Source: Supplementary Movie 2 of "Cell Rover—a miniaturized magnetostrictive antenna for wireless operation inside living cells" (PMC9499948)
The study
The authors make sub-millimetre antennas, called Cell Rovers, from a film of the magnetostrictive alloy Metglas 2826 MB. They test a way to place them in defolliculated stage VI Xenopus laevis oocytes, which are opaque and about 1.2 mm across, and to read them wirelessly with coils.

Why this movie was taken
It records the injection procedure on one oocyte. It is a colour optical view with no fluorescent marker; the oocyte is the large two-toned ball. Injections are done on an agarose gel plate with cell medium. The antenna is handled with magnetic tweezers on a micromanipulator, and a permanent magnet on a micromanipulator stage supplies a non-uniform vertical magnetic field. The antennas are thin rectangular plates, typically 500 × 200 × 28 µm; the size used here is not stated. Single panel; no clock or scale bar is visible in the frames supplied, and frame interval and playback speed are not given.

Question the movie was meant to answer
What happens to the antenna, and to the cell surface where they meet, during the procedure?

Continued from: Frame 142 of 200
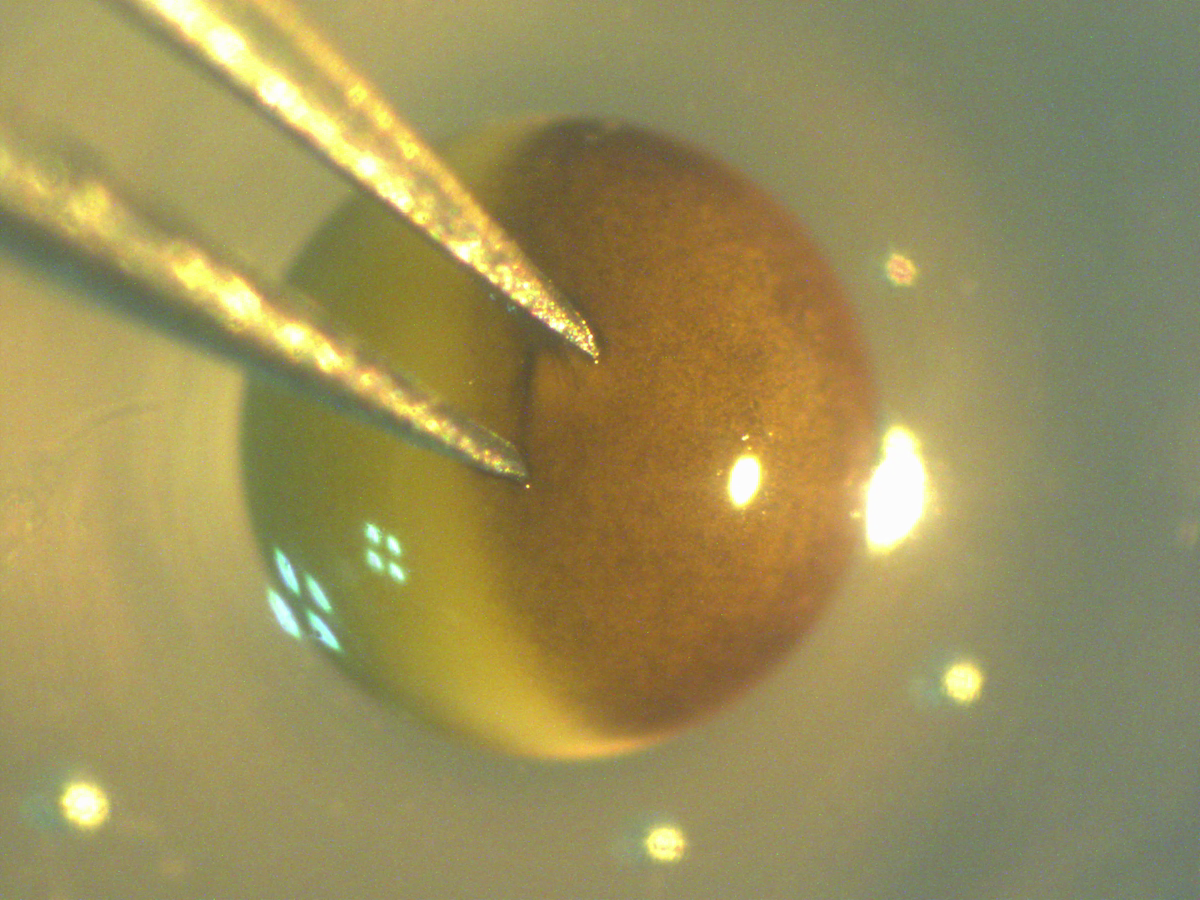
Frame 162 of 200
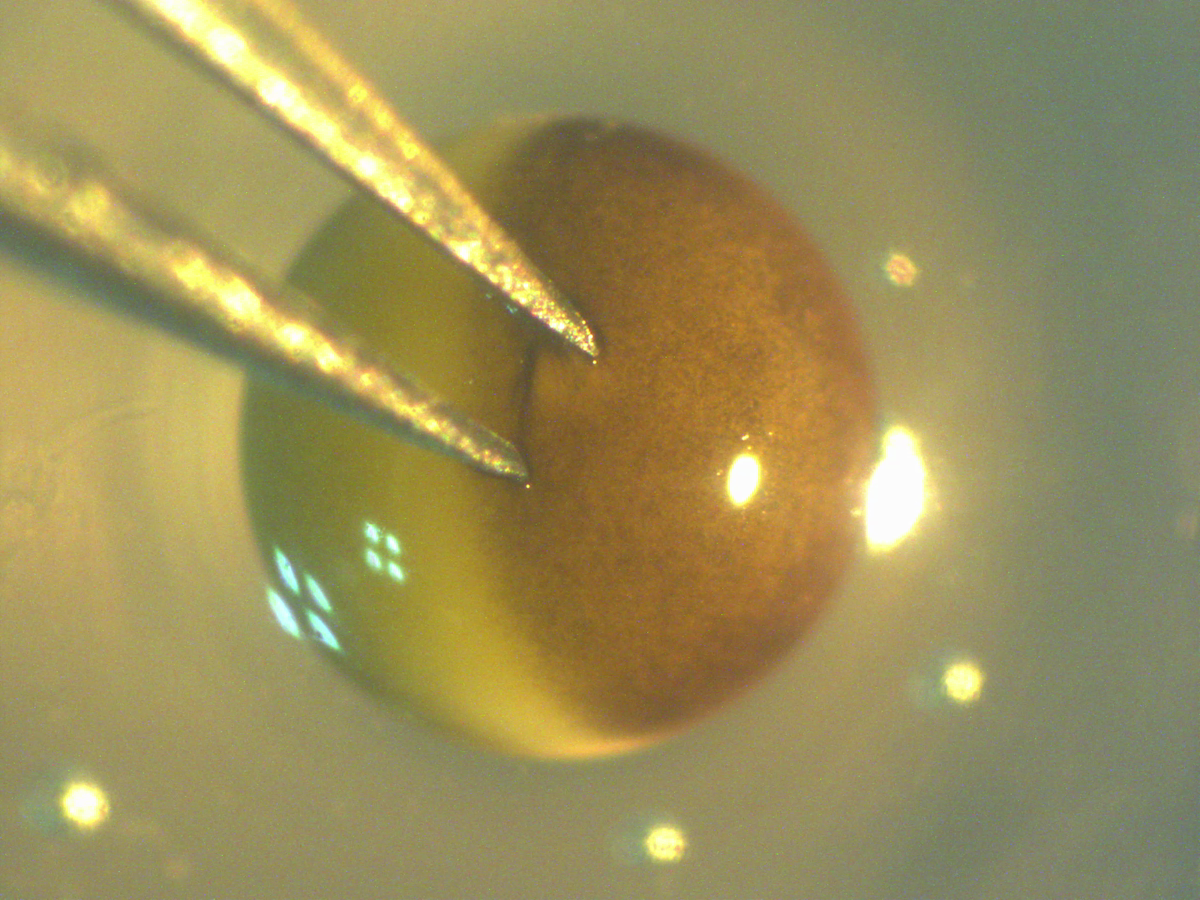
The oocyte surface is now nearly at rest around the entry site. The narrow dark cleft between the tweezer tips keeps its place and nearly its length, while the last fine creases beside the upper tip fade a little more and the pigmented cortex there looks smoother. The pigment beside the cleft, however, stays within about a micrometre of where the descent left it. The vitelline envelope and cortex are probably losing their last fine wrinkles without springing back, so the inward displacement is being held, either by the sunken plate or by slow viscous relaxation.

The antenna does not come back into view, so whatever holds it below the surface is stable. It could be free in the yolky cytoplasm, or still pulled down by the magnet inside a closed-over pocket; the opaque cell hides the difference.

The cleft has not shortened or rounded and no pigment gathers around it, so active actomyosin closure is still not visible. The cell margin stays sharp with no yolk escaping, which suggests that any breach is plugged or pressed shut.

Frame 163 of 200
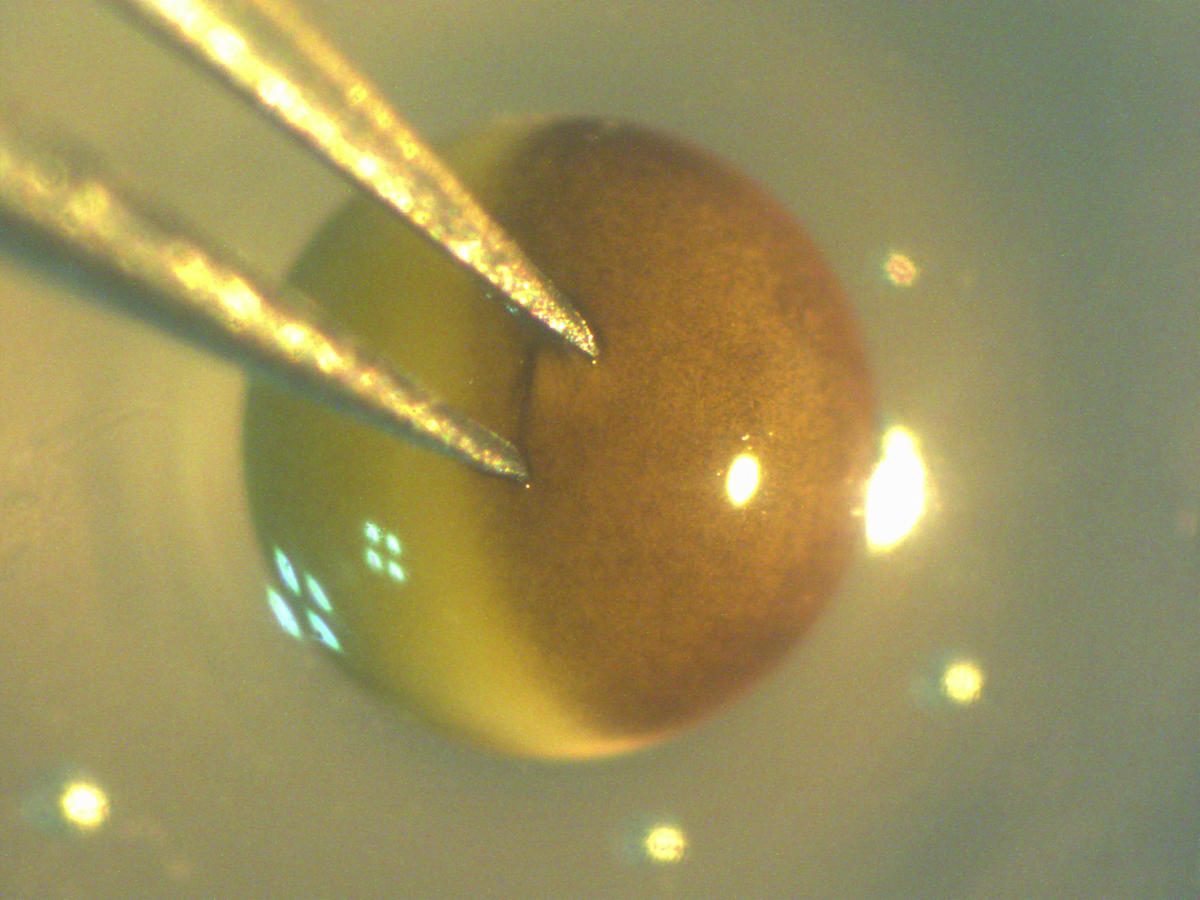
The oocyte did not visibly change over this single-frame step. The dark cleft where the antenna went down keeps its length and position between the tweezer tips, the pigmented cortex beside it stays smooth, and the plate does not reappear, so the surface neither springs open nor pushes the antenna back out.

The faint bands in the medium beside the vegetal half soften, but the cell margin there stays sharp and its reflections hold their shape, so shifting light is more likely than leaking yolk or a change in local curvature.

One frame is too short to show the slow end of the recoil or, going by other oocyte studies, actomyosin closure. The steady cleft fits lips pressed together over a breach as well as a closed-over pocket, so membrane crossing is still not settled.

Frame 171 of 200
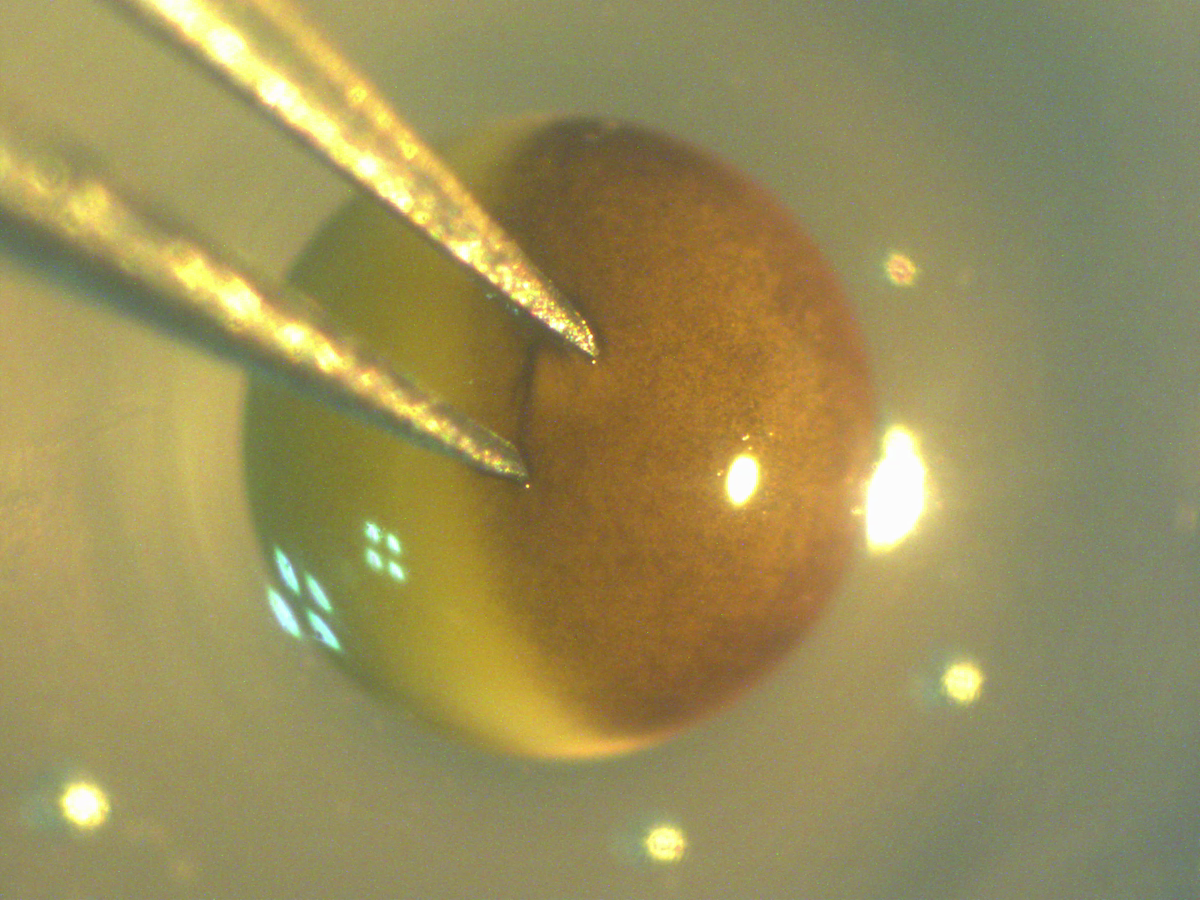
The cleft where the antenna went down did not visibly change over these eight frames, but the cortex beside it may be starting to ease back. The narrow dark line keeps its place between the stationary tweezer tips, the pigmented cortex stays smooth, and the antenna does not reappear. The nearby pigment moves away from the site by roughly a micrometre, while the far animal surface stays still. This is close to the limit of what can be resolved; if real, the envelope and cortex are probably beginning to shed their stored strain by slow viscoelastic recoil.

The cleft neither gapes nor draws pigment inward, the opposite of what a contracting ring would do, and the vegetal margin stays sharp with no yolk escaping. The ends of the cleft lie close to or under the tweezer tips, so its constant visible length is only weak evidence against actomyosin closure, which could begin at those hidden ends. A sealed breach and a closed-over pocket still look alike from above.

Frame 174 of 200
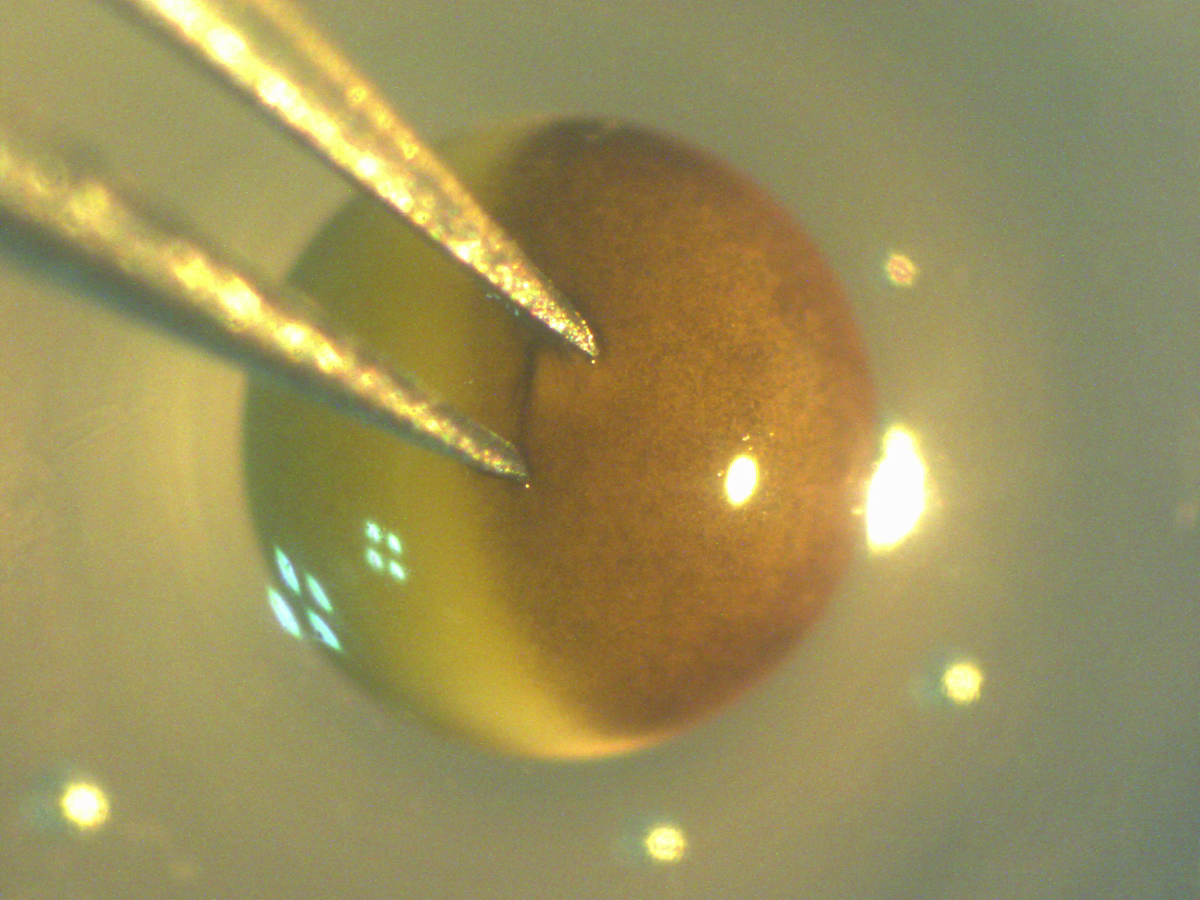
The oocyte did not visibly change over these three frames, which extends the near-steady state at the entry site. The dark cleft keeps its line between the stationary tweezer tips, the pigmented cortex beside it stays smooth, and the antenna remains out of sight. The vegetal margin stays sharp while the light in the medium beside it flickers slightly, so there is still no sign of escaping yolk.

The tips still flank the cleft. If they touch the envelope, they could be pressing its lips together or holding them in place, so the quiet surface is not yet proof that the cell seals itself. The steadiness does suggest that turgor and cortical tension are not forcing a breach open, but it cannot separate a plugged hole from a closed-over pocket, and the interval is probably too short to reveal slow actomyosin closure.

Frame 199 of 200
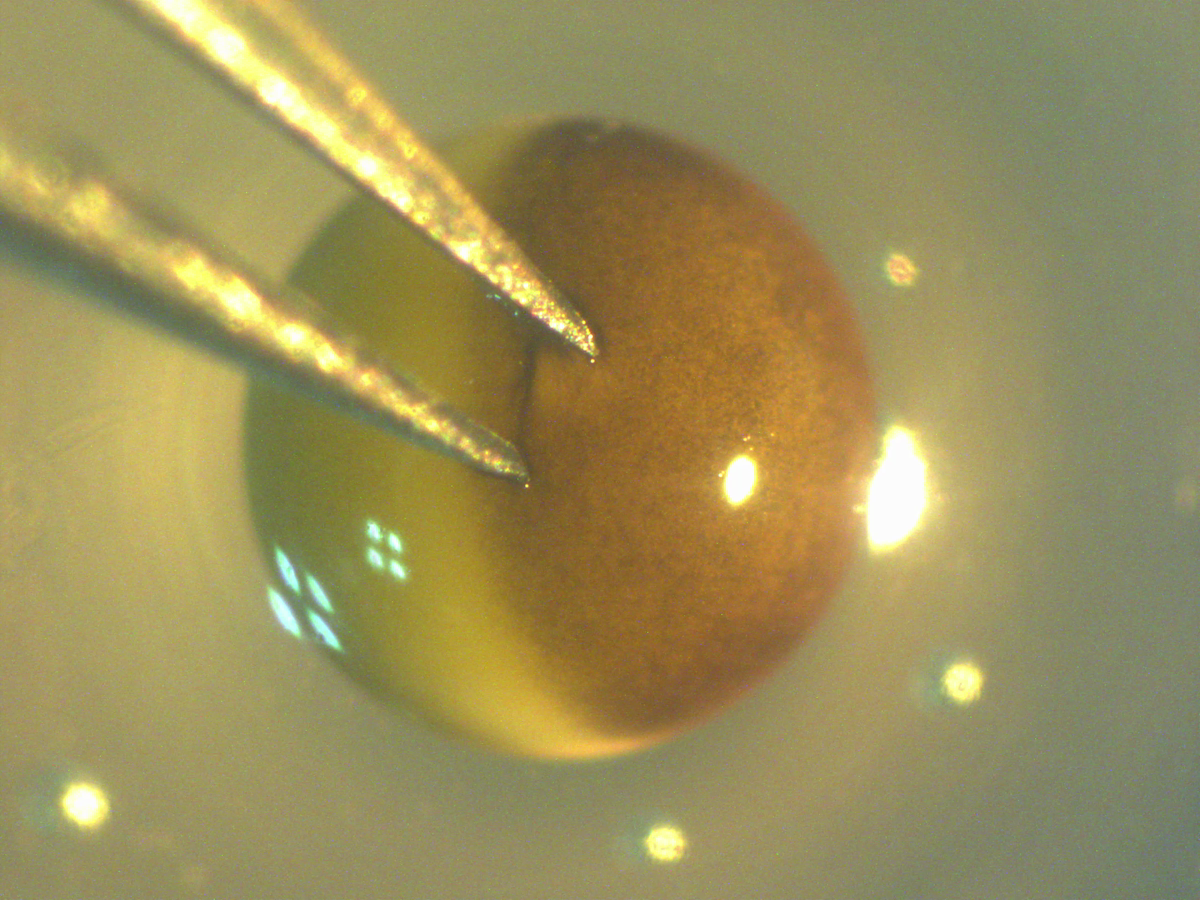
The oocyte ends the movie with its cleft unchanged and the cortex around it slowly easing back. The dark line keeps its place between the tweezer tips, the smooth pigmented cortex beside it gains no new folds, and the antenna stays out of sight. The vegetal margin remains sharp and no yolk escapes.

Over these 25 frames the pigment beside the entry site drifts about 3 µm away from it, while the far animal surface barely moves and the tweezers stay still. This is only a small part of the inward displacement made during the descent, so the envelope and cortex are probably recoiling slowly and incompletely, as a viscoelastic layer would. A small change in the slope of the medium's surface could mimic some of it. If the plate broke through, the narrow slit is probably pressed shut by the surrounding surface and plugged by dense yolky cytoplasm. A closed-over pocket would still look the same.

Pigment moves slightly away from the cleft and none gathers there, so active actomyosin closure is not shown. The movie ends with the tips still flanking the site, leaving untested whether the oocyte stays sealed, or survives, once they are withdrawn.

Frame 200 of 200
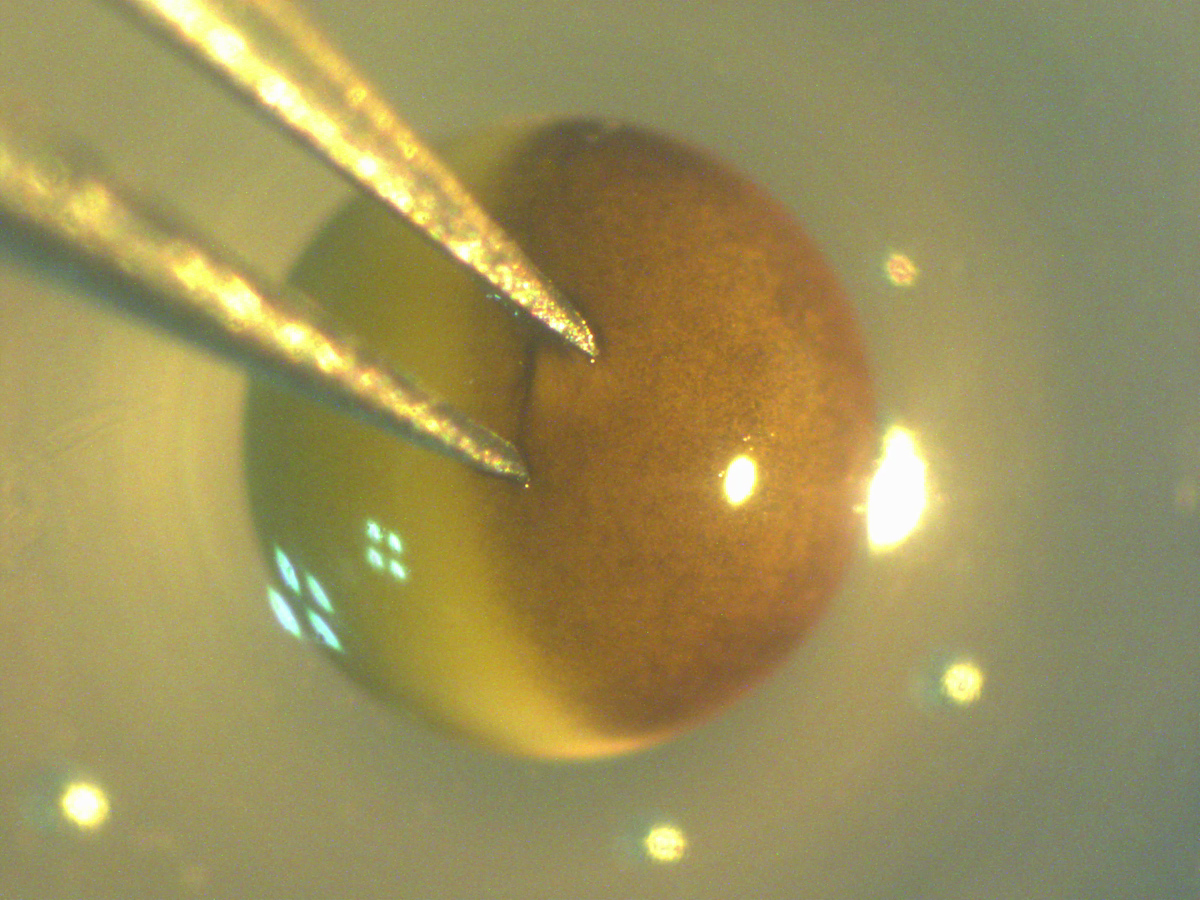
The oocyte shows nothing new in this last step, because the frame repeats the previous image. The dark cleft between the tweezer tips keeps its line, the pigmented cortex beside it stays smooth, the antenna remains out of sight, and the cell margin is sharp with no yolk escaping.

Across the whole movie, the surface first held with only slight creep, then buckled into folds as the plate was drawn down. The cell then shifted abruptly as the last of the plate vanished, and the cortex finally eased back a little around a narrow cleft. That order fits a tough envelope and cortex that stretch, probably give way, and relax viscoelastically, with little need for an active response to explain what is seen. The persistent cleft shows that the surface has come together but has not restored its smooth contour. Whether the membrane has resealed beneath it, or the plate still sits in a closed-over pocket, cannot be told from above. Withdrawing the tweezers, or testing the cell for leakage, would help to decide.

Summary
The system is one Xenopus oocyte whose vitelline envelope (probably still present), plasma membrane and actin-rich cortex enclose dense, yolky cytoplasm. From frames 1 to about 90 the antenna, held over the pigmented side near the equator, stays largely exposed. It shifts or tilts in small steps from about frame 38, most clearly between frames 64 and 65, and the nearest pigment creeps about 4 µm toward it by about frame 66. From about frame 92 to 117 the plate starts to move and then sinks, probably pulled by the magnet. The surface around it buckles into branching folds, with pigment beside it dragged about 12 µm inward. The last exposed metal disappears between frames 126 and 128 and its glint by frame 131. Over frames 126 to 142 the whole cell shifts by up to about 10 µm, the folds weaken, and a narrow cleft about 0.2 mm long remains. The cortex then rests until about frame 162 and eases back by roughly 5 µm by frame 200, with no visible yolk leakage or large shape change. Distances assume a 1.2 mm cell; real durations are unknown.

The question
The movie answers partly. It shows clearly that the antenna goes from exposed (frames 1 to about 92) to hidden below the surface (by about frame 131) and does not reappear by frame 200. The surface where they meet folds inward as the plate descends (about frames 95 to 126), then closes into a narrow cleft (frames 131 to 200). Insertion into the cell is the likeliest reading, but the opaque oocyte hides the plate, so a deep pocket of unbroken membrane is not excluded. Membrane resealing, and survival after the tweezers are withdrawn, are not shown.

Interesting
1. The whole oocyte moves just as the last of the plate vanishes (frames 126 to 142): its margin beyond the upper tip shifts out nearly 10 µm and pigment across the animal hemisphere slides 8 to 13 µm, while the tweezers stay still. This looks like release of a load, by breakthrough or by the plate leaving the tweezers. Confidence is high for the motion, low for the cause. A side view with force sensing and a membrane dye would separate these.

2. The cleft persists without visible pigment gathering, and nearby pigment drifts slightly away from it after frame 162, so early closure may be mostly passive, with lips pressed together and yolk plugging the gap. Confidence is moderate for the absence, low for the mechanism, because the tips hide the cleft's ends. Imaging labelled actin and myosin, with and without external calcium, while measuring membrane resistance, would help.

3. The pigment nearest the plate creeps toward it during the early hold (about 4 µm, frames 1 to 66), less so farther away. The surface may already be loaded before the plate sinks. Confidence is low, because a changing slope of the overlying medium could bend the image. Repeating this with the medium's surface flattened under a coverslip would test it. The fine lines running from the plate to the lower tip at the start fade by about frame 98, before the cleft line darkens, so they are weak evidence for a slit made beforehand.

